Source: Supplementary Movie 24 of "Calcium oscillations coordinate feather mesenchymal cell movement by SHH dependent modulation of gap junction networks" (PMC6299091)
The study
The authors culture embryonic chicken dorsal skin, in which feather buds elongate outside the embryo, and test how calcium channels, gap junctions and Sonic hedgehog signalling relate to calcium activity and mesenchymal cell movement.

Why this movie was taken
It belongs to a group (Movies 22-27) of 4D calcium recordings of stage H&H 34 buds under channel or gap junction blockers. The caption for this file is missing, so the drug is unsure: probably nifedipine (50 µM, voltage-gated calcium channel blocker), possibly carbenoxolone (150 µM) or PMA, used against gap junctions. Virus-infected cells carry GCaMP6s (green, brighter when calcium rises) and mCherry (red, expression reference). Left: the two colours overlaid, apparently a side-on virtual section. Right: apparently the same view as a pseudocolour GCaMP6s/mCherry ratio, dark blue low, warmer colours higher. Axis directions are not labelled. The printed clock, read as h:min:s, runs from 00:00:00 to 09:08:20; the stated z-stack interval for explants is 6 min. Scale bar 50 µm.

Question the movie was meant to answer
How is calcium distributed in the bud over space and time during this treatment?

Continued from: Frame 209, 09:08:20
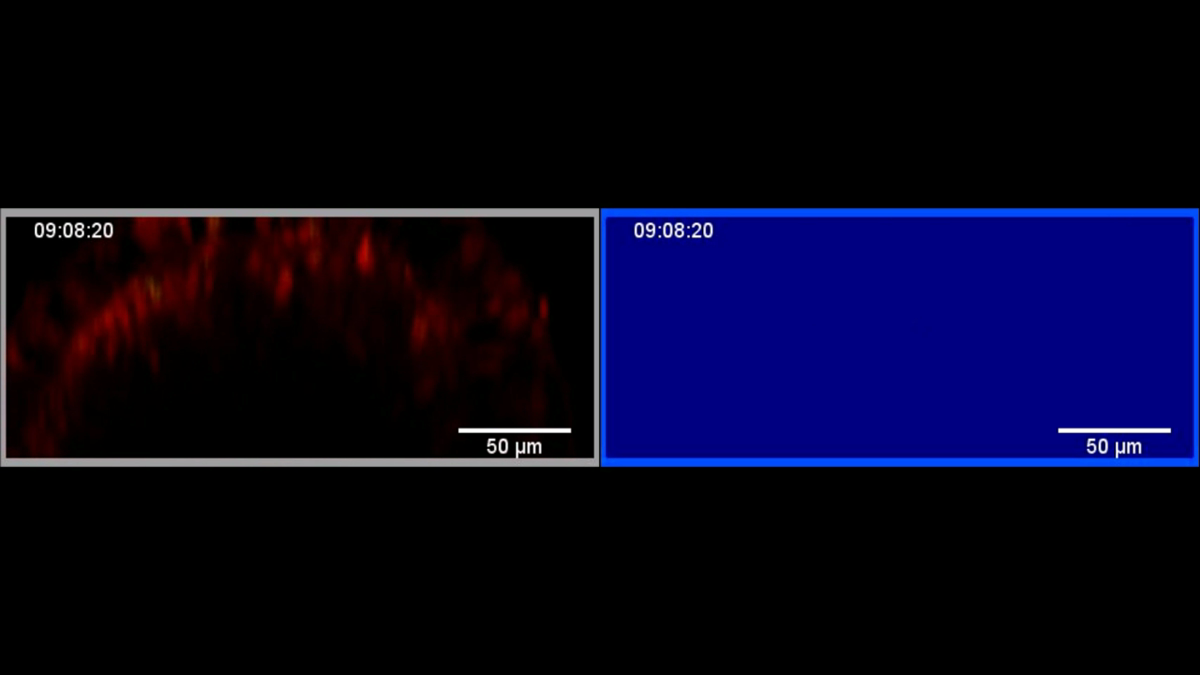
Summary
In the feather bud, columnar epithelium covers dermal mesenchyme. Other work finds that the gap junction protein Cx43 helps calcium signals pass between these cells and regulates their movement as the bud elongates (PMC11161087). Here, calcium stayed low in most mCherry-marked cells of this section for nine hours, and no tissue-wide wave or synchronous oscillation appeared.

Two deep spots present at 00:00 were gone by about 00:32. A deep flank cell registered from about 01:19 to 02:47, with weaker GCaMP6s around that. At 01:51 one epithelial cell flashed together with a second site about 27 µm away. Faint core traces had mostly faded by about 05:49, when a brief boundary streak appeared. From 06:21–06:29, two deep core sites rose, stayed high together for about 40 minutes, diverged at 07:09–07:17 and were silent by 08:04. No cell cleared the ratio floor in the last hour, although weak GCaMP6s traces continued.

Meanwhile both layers rose, the apex by roughly 25 µm before meeting the edge of the field around 04:15, and tissue across the section by roughly 45–55 µm over nine hours. Carriage or drift probably dominates, with some local cell reorientation.

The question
The movie answers this largely for one section. Calcium was low across most of the infected bud, with rare, local and mostly asynchronous rises, never covering more than about 0.3% of the ratio view. The frames at 00:00, 04:38 and 09:08 show the near silence, 01:51 the paired epithelial flash, 02:15 the flank cell, and 07:01 the joint core signal. A volume view of apparently the same bud (Supplementary Movie 22) shows a few more active cells in other planes, including a patch of epithelial cells at 01:51 and two cells at 09:08, so the activity is sparse rather than absent.

In contrast, an apparently untreated bud (Supplementary Movie 21, caption not available) lights a band of mesenchyme from about 00:40, reaching roughly a fifth of the view, while its epithelium stays dark. The treatment therefore probably removed coordinated mesenchymal activity, although this compares one bud with one. The pattern cannot identify the drug: the study's captions report that nifedipine, carbenoxolone and PMA each reduce evoked calcium entry, and carbenoxolone suppresses store release in endothelium (PMC9328419). Transients shorter than the stack interval of about 8 minutes could be missed, and uninfected cells are unseen.

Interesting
1. Two core sites roughly 16 µm apart became strong within about 8 minutes of each other, then diverged, and a third cell in another plane lit at about the same time. A weakly coupled group is possible, but a common trigger, stress or movement through the section also fit; confidence is low. Faster full-volume imaging, dye transfer and store-release inhibitors would help separate these.

2. Both layers kept rising, and core cells changed tilt, while calcium was mostly silent. The apparently untreated bud also rose, by about 20 µm in its first two hours, so the rise needs neither the drug nor strong calcium activity. The displacement is certain, but active movement is uncertain because drift or turning could mimic it. Tracking nuclei in 3D against fixed landmarks, with and without the drug, would test this.

3. The deep core lost most of its visible mCherry by 09:08, while a marked band remained beneath the epithelium. The apparently untreated bud lost it too, so the drug is probably not the cause. Total mCherry in this section did not fall, which argues against bleaching alone; marked cells carried upward, with unlabelled or poorly imaged tissue below, fit better. A nuclear label in every cell, a death marker and late whole-bud sectioning would distinguish these.

